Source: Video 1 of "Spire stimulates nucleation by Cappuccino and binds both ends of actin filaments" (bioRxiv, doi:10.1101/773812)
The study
Spire and Cappuccino (a formin) are two actin nucleators needed to build the actin mesh of the Drosophila oocyte. The authors combine purified proteins, beads and fly genetics to ask how the two work together on actin.

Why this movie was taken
It introduces the bead assay, meant to mimic Spire held on a surface with Cappuccino supplied from solution. There are no cells. Streptavidin beads 1 µm across (Flash Red, shown in green; they may look white where they overlap magenta) carry the biotinylated N-terminal half of Drosophila Spire (SpirNT) and were incubated with the C-terminal half of Cappuccino (CapuCT). They sit on a coverslip with 1 µM actin, 20% labelled with Oregon Green (shown in magenta), and 1 µM fission yeast profilin. TIRF microscopy, which shows a thin layer next to the glass. Single panel after an opening title card. Time zero is when the actin mix was added; imaging typically began about 30 s later. The printed clock, apparently min:s, ends at 03:00. Scale bar 10 µm.

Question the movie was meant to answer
How does the labelled actin signal change over time, and where, when beads carry both proteins?

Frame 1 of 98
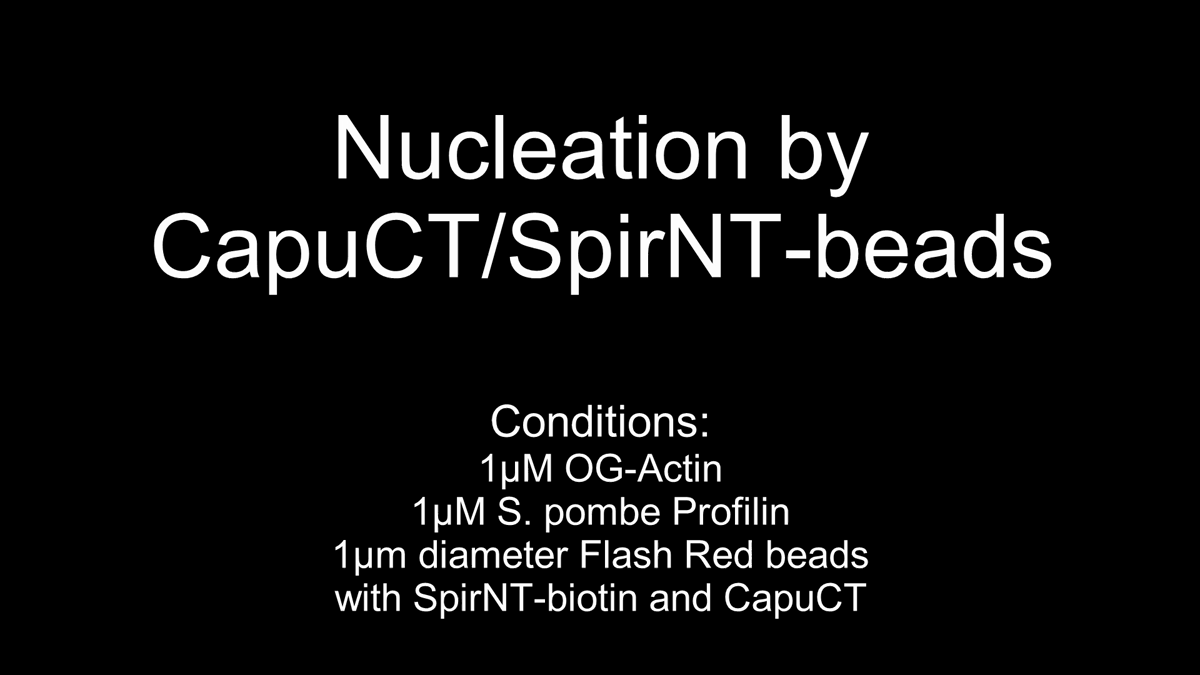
This is a reconstituted actin nucleation system that puts Spire on a surface and lets Cappuccino join it from solution. SpirNT is anchored to each bead through biotin and contains a KIND domain and four WH2 domains, which in other work bind actin monomers and help assemble them into a seed. CapuCT contains the FH1, FH2 and tail regions. Its tail binds KIND, so Spire should recruit it to the bead. The FH2 dimer can nucleate filaments and ride a growing barbed end, while FH1 feeds it profilin-actin. Profilin, here equimolar with actin, suppresses spontaneous nucleation, so the beads should have an advantage over bulk solution as sites of new filaments, though some background assembly remains possible.

The experiment asks whether filaments arise at the beads, and whether they stay attached or grow away from them. Oregon Green-actin near the glass will report this. Signal on a bead alone could also be monomers held by WH2 domains or captured filaments, so filaments seen elongating from the bead would be stronger evidence for nucleation there.

So far the movie shows only its title card, listing 1 µM actin, 1 µM profilin and the doubly loaded beads. No bead or filament is visible, so the starting state of the actin is still unknown.

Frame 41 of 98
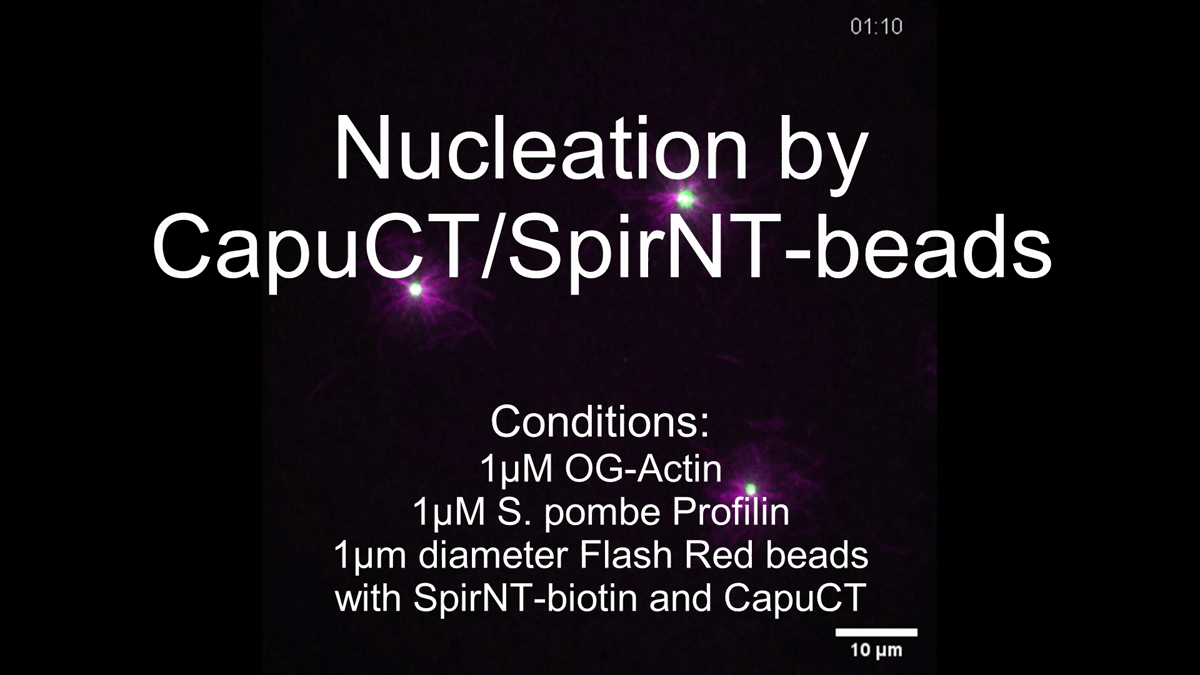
The doubly loaded beads have become the dominant sites of actin assembly. By 01:10 all three clear beads carry dense, radiating Oregon Green-actin filaments, while the glass between them has only a few faint, separate ones. This asymmetry favours nucleation at the beads over capture of bulk filaments and is more than WH2-held monomers could produce, though filament birth itself was not seen.

Most rays end roughly 7-10 µm from the bead, with a few fainter threads farther out. Free barbed ends in 1 µM actin are usually expected to add only about 2 µm in this time, so it is tempting to credit CapuCT with feeding profilin-actin to fast barbed ends. Length alone does not show that: in a companion movie, beads carrying SpirNT alone, without Cappuccino or profilin, have asters of similar reach at the same clock time. Annealing or overlap could lengthen threads in either case. The dim outer threads would fit a formin, since formin-bound filaments grown with profilin often incorporate less labelled actin (PMC10797183), but filament crowding also brightens the centre. Which end faces the bead cannot be told from this frame.

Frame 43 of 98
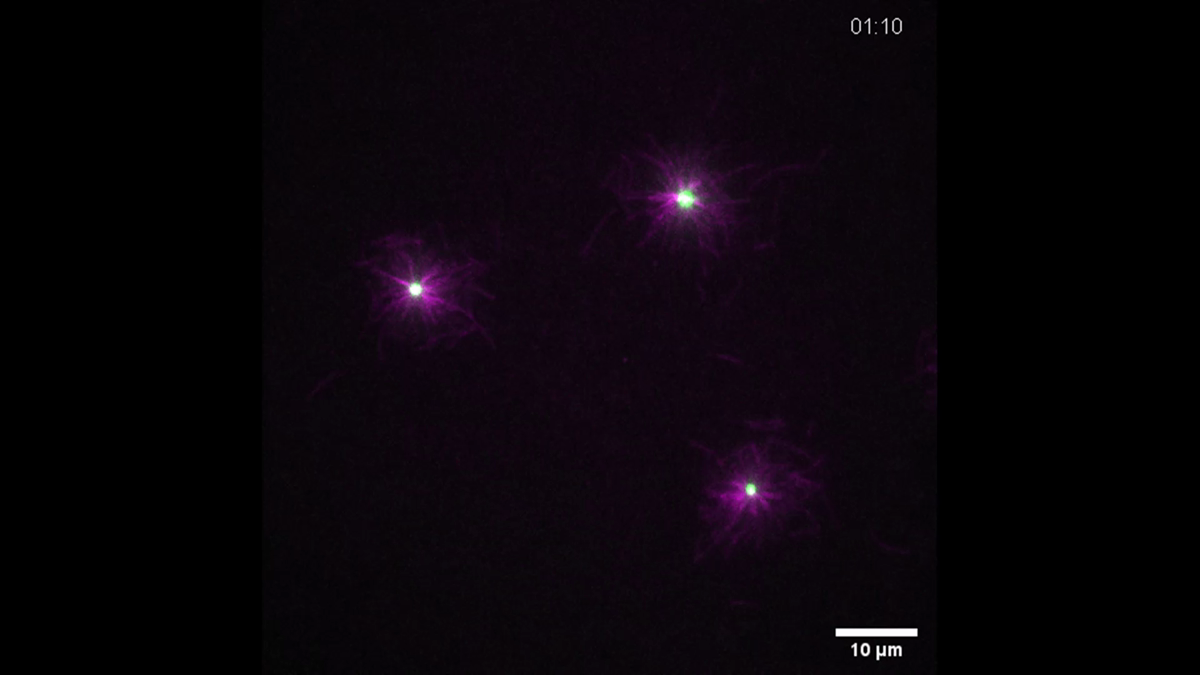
The assembly state is unchanged because the experiment's clock still reads 01:10, so growth, movement and release cannot be judged here. With the title gone, all three Spire/Cappuccino beads clearly sit at the centre of a roughly radial actin aster. Filaments leaving in many directions fit many nucleation sites spread over the bead surface. A few more filaments cluster at the right edge of the field and may belong to a source just outside it.

Near the upper bead, faint threads lie as far as about 17 µm out, but cannot be traced back continuously to it. Growth from the bead to that distance would need roughly 0.25 µm/s, so a single bead-born filament still attached there is less certain. Other short pieces at the aster edges lie crosswise to the rays. These may be filaments released from the bead, perhaps with Cappuccino at their barbed ends, separately nucleated filaments, or stretches of attached filaments whose middles rise out of the thin TIRF layer.

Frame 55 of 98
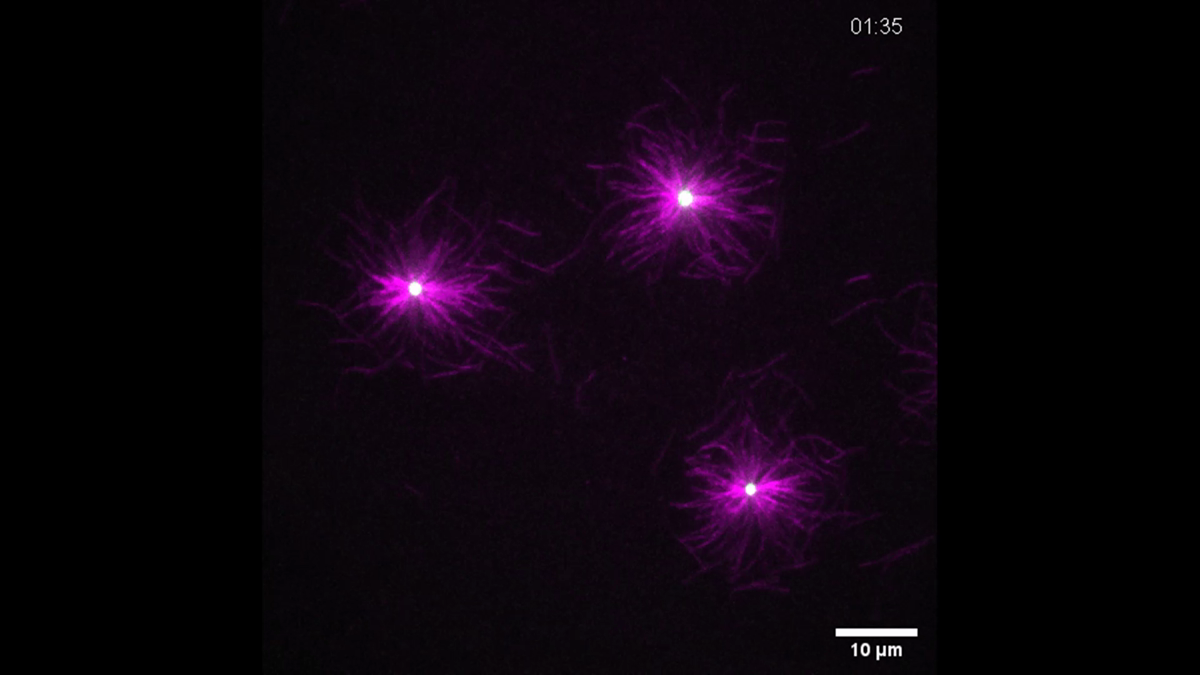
The Spire/Cappuccino beads keep building actin rather than just holding an early burst. From 01:10 to 01:35 all three asters become steadily denser, their labelled actin rising by more than half, and their edges advance by roughly 2-5 µm, about 0.1-0.2 µm/s. Free barbed ends in 1 µM actin would be expected to add under 1 µm in that time, so formin-assisted elongation from profilin-actin is a good candidate. It is not proven, because asters on SpirNT-only beads in a companion movie spread at a similar pace, and outward movement of released filaments or their settling into the TIRF layer could contribute. More rays and a brighter core suggest continued nucleation, but longer, overlapping filaments would also add signal.

Most filaments stay organised around a bead, so at least some attachment persists. At the right edge a further set of filaments grows denser and converges beyond the field, probably on a fourth bead. Others appear loose: a short piece beyond the left aster shifts and changes shape. Release and separate nucleation both remain possible. By 01:30, threads from the left and upper asters meet at a kink, which looks more like crossing or contact than proven annealing. Subunit addition at the bead versus at distal tips is still unresolved.

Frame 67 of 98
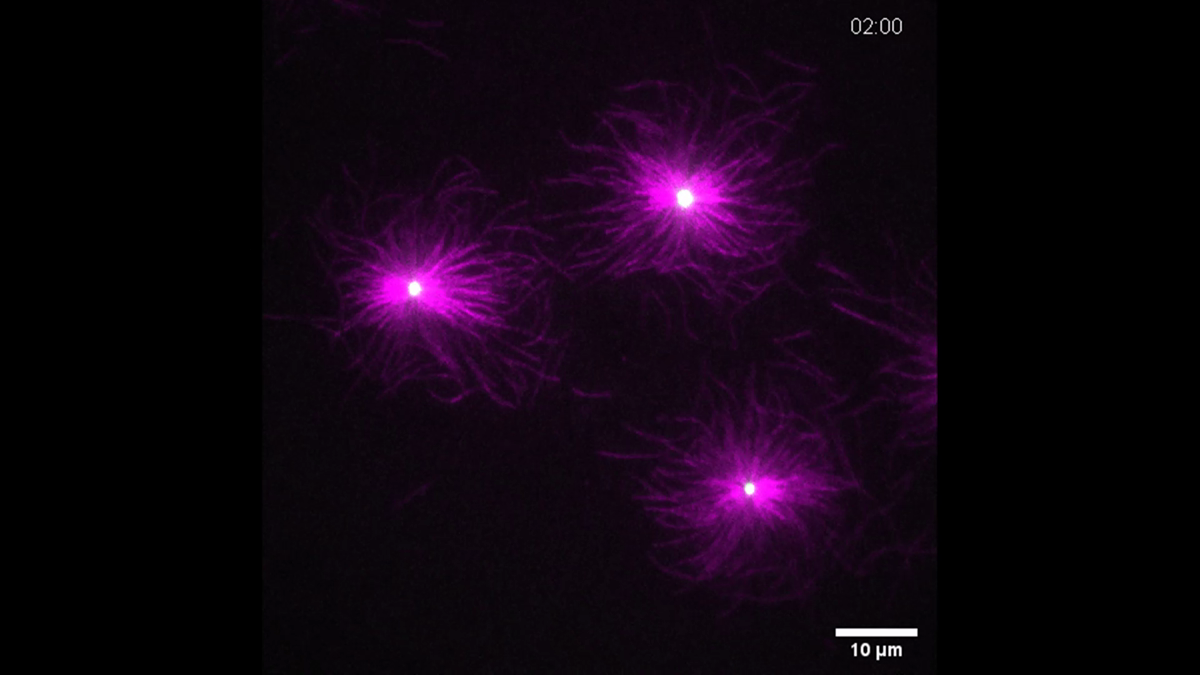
The beads remain active assembly centres, with no clear slowdown. From 01:35 to 02:00 their main actin edges move out another 3 µm or so, about the earlier pace, so the actin supply is probably not yet limiting. The cores also broaden and brighten, fitting continued nucleation, although filament overlap adds signal and a brief loss of focus at 01:50, followed by refocusing, makes step-by-step brightness less reliable.

The filaments stay radial near the beads, where tethering and crowding probably restrain them, while their outer parts curve and change shape, as flexible filaments free at that end would. This still cannot show whether Cappuccino holds barbed ends at the bead or elongates them at distal tips.

The kinked thread between the left and upper asters parts by about 01:45 and does not persist as a bridge, favouring temporary contact over annealing, though breakage is possible. The filaments entering from the right edge become a denser fan, strengthening the case for a fourth bead there. Elsewhere the glass stays sparse, with only occasional short filaments, so assembly remains strongly bead-centred.

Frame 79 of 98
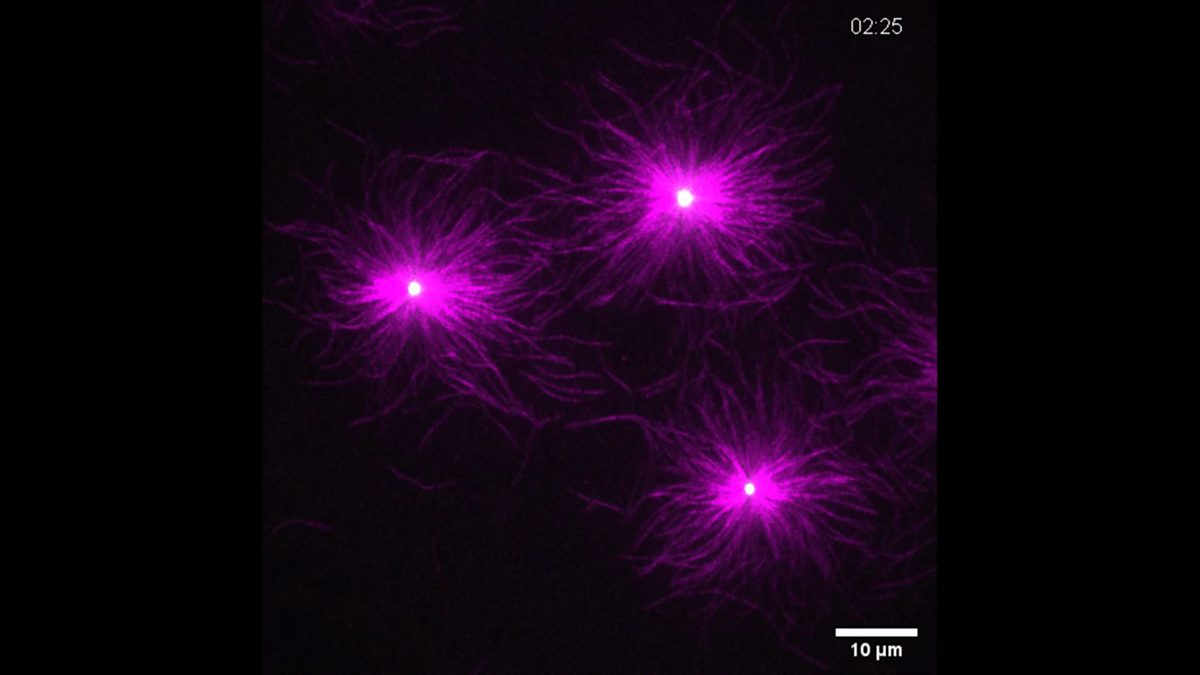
The Spire/Cappuccino beads are still assembling actin, and their asters have grown far enough to overlap. From 02:00 to 02:25 the labelled actin around each bead rises about as fast as before, most edges advance roughly 1.5-3 µm, slightly less than in the previous interval, and the dense cores broaden, most clearly around the upper bead. A rough estimate explains the lack of a clear slowdown: a hundred 20 µm filaments would hold under a tenth of the actin in the surrounding 20 µm half-sphere, and diffusion would replenish it.

Filaments from the left and upper beads now interleave, and some from the left reach toward the lower one. These contacts keep rearranging, and the beads are not drawn together, as expected without crosslinkers or motors, although beads stuck to the glass would not move anyway.

A long filament lying across the upper aster's lower edge could be bent or released; its attachment is unclear. Filaments at the upper left also multiply, perhaps from another bead outside the field. Isolated filaments remain few, so assembly is still bead-centred, but barbed-end orientation remains unresolved.

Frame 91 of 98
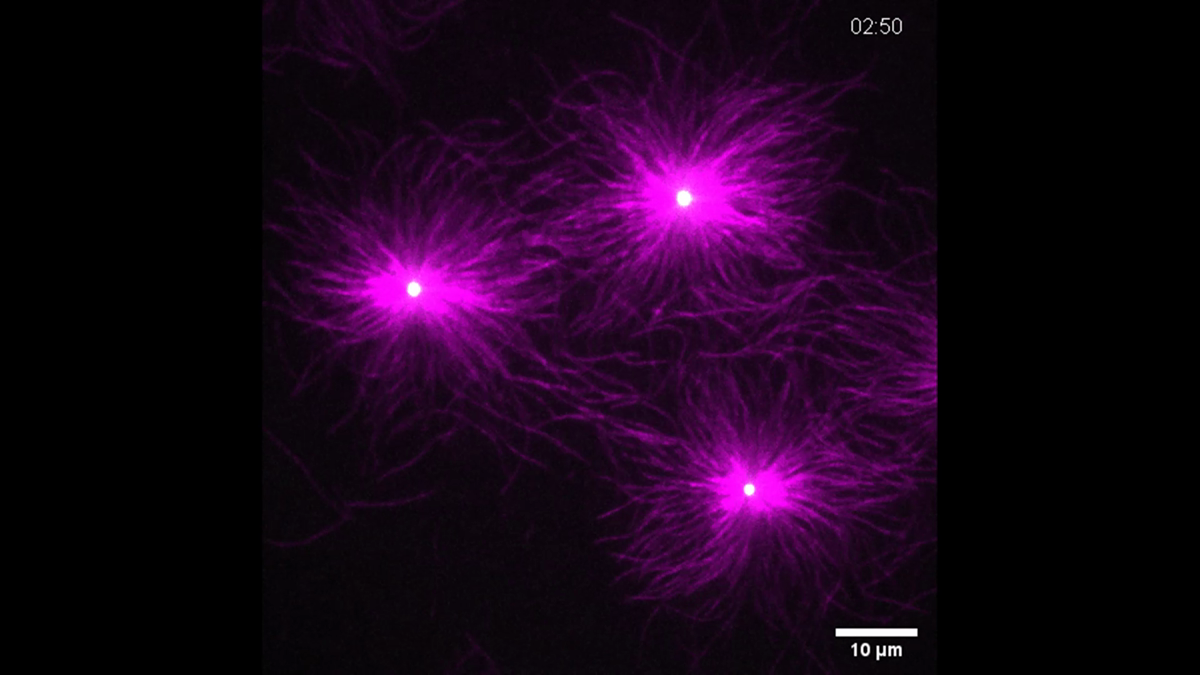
The Spire/Cappuccino beads are still feeding actin into their asters, and the gap between them is filling in. The longest threads at the upper bead now reach about 28-29 µm, up from about 23 µm, faster than the main edges, so straightening or settling near the glass probably adds to growth. Crossing filaments make most other edges hard to measure. The cores widen further, consistent with continued nucleation, but their saturated signal cannot give a rate.

Filaments from the left, upper, lower and right-hand sources now share the middle ground. Many bend sideways there, probably because flexible filaments are crowded into a thin layer near the glass. They keep rearranging without forming stable bridges. The long filament across the upper aster's lower edge is no longer recognisable by 02:35, so it was not firmly held there.

Far from the beads, a few long filaments now cross or touch at the lower left. One that stays in view lengthens from about 9 to 12 µm between 02:25 and 02:50, roughly 0.1 µm/s, so a filament with no visible bead contact grows about as fast as the aster edges. Its growing end therefore does not need a bead; it could carry Cappuccino or be free. Another gains about 4 µm within 5 s, which needs drift or settling into the TIRF layer. They may have been released or nucleated separately.

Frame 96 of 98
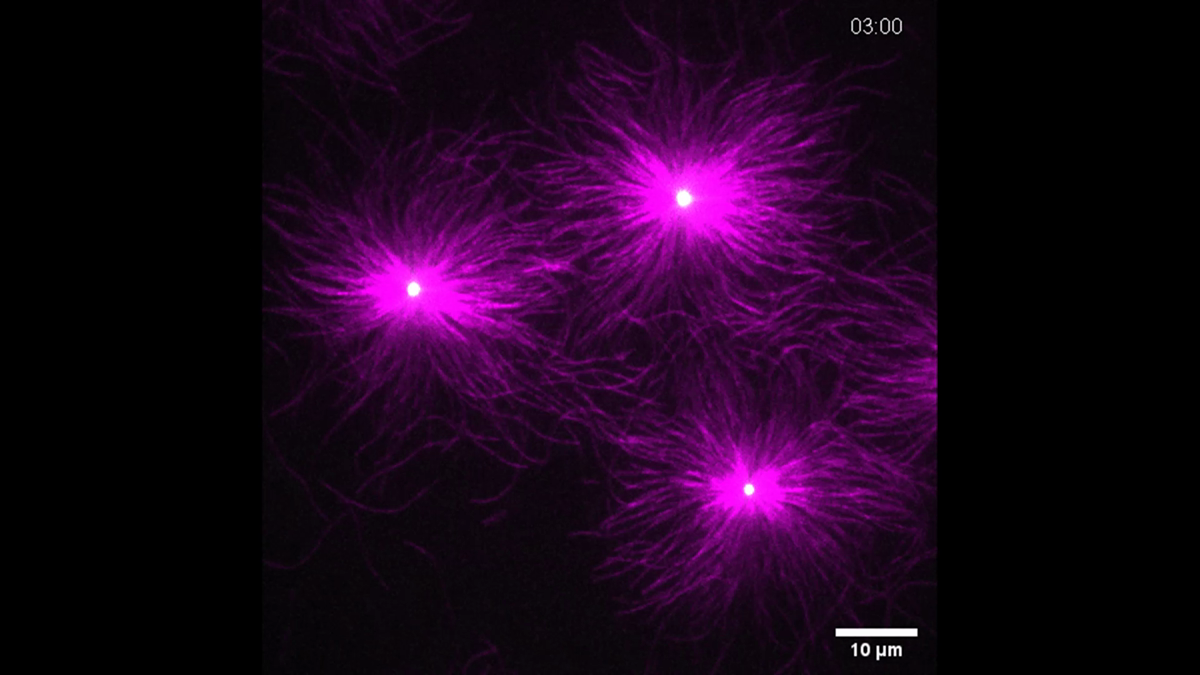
The Spire/Cappuccino beads are still the main source of actin at the end of the clock. In 10 s, steady growth should add only 1-1.5 µm, and most of the visible change is instead filaments bending and moving sideways. A gap in the upper aster's dense right side closes by 02:55, and curved threads between the upper and lower beads are rearranged. One thread at the upper right reaches about 3 µm farther, nearly all of it within the first 5 s and then hardly any, so straightening or settling into the TIRF layer probably contributes. The labelled actin around the beads still rises, which fits continued assembly but cannot count new filaments.

At the lower left, the three long filaments that met have shifted: two still cross, while the third has moved off and now extends past the old meeting point. Their contact is therefore sliding or loose rather than a fixed junction. More curved pieces lie below the left aster, possibly released or only partly visible.

Overall, actin assembly began by 01:10, stayed bead-centred and had not visibly plateaued by 03:00. This supports local nucleation. Formin-assisted elongation is likely from the ingredients, but the movie alone cannot assign each protein's role or show which filament end is at the bead.

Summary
SpirNT is anchored to the beads and probably recruits CapuCT through its KIND domain. Together they could assemble actin seeds, while CapuCT's FH1 and FH2 domains speed barbed-end growth from profilin-actin. Equimolar profilin suppresses spontaneous nucleation, which favours assembly at the beads.

By 01:10, three beads already carry radial actin asters, most rays ending 7-10 µm out, and the surrounding glass is nearly bare. Through 03:00 the asters become denser and their main edges advance fairly steadily at about 0.1 µm/s. Neighbouring asters meet by 02:25 and interleave, with edges near 17-21 µm at the end and some threads longer. Actin from a source at the right edge of the field, probably a fourth bead, joins them. The filaments bend and rearrange, but the beads stay in place. Growth had not visibly plateaued when the clock ended.

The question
Labelled actin increases throughout the recorded period and is concentrated around the beads, forming dense cores with filaments extending outward. Around each bead it rises at least four- to fivefold from 01:10 to 03:00, an underestimate because the cores saturate. Frame 43 shows the local origin most clearly, because the asters are still separate; frames 67, 79 and 96 show them expanding, brightening and interleaving. Isolated filaments stay few, although more appear by 03:00.

The movie answers where and how the signal changes clearly, but only partly how Spire and Cappuccino cause it. The first nucleation events are missed, core saturation prevents filament counts, and filament polarity and CapuCT's position are unresolved. Companion movies help. With the same actin and profilin but SpirNT alone, the bead shown carries only one or two filaments for minutes, so Cappuccino probably restores dense assembly when profilin is present. With SpirNT alone and no profilin, asters reach a similar size at 01:10 and spread at roughly 0.06-0.14 µm/s, while far more filaments litter the glass. Edge speed therefore does not identify formin-driven elongation. Some free filaments in that formin-free movie already exceed 20 µm at 01:10, so simple expectations for barbed-end growth (about 0.03 µm/s) do not explain length there either; annealing or clock offset may contribute.

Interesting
1. The cores keep broadening while the edges advance, so the beads may nucleate repeatedly rather than once. Confidence is moderate, since overlap and settling into the TIRF layer also add signal. Adding a second actin colour midway, at unsaturated exposure, would reveal filaments made only of new actin.

2. Filaments stay radial near the bead, but their outer parts bend freely, suggesting tethering at one end. That end could be barbed, held by bead-bound Cappuccino, or pointed, with growth at distal tips. An isolated filament with no visible bead contact lengthens at about 0.1 µm/s, like the aster edges, so fast growth does not require the bead. This is compatible with distal-tip growth but does not prove it. The same colour switch would place new actin at the bead or the tips, and labelled CapuCT would show whether it travels with the tips.

3. Loose-looking filaments become more common near the asters, notably below the left one by 03:00. They might be released after nucleation, freeing the bead to nucleate again. In a companion movie of a SpirNT-only bead with profilin, a filament appears to leave the bead after several minutes, so release is plausible. Confidence is low here, because separate nucleation and segments leaving the TIRF layer look similar. Faster imaging with sparse beads and labelled CapuCT could catch release directly.

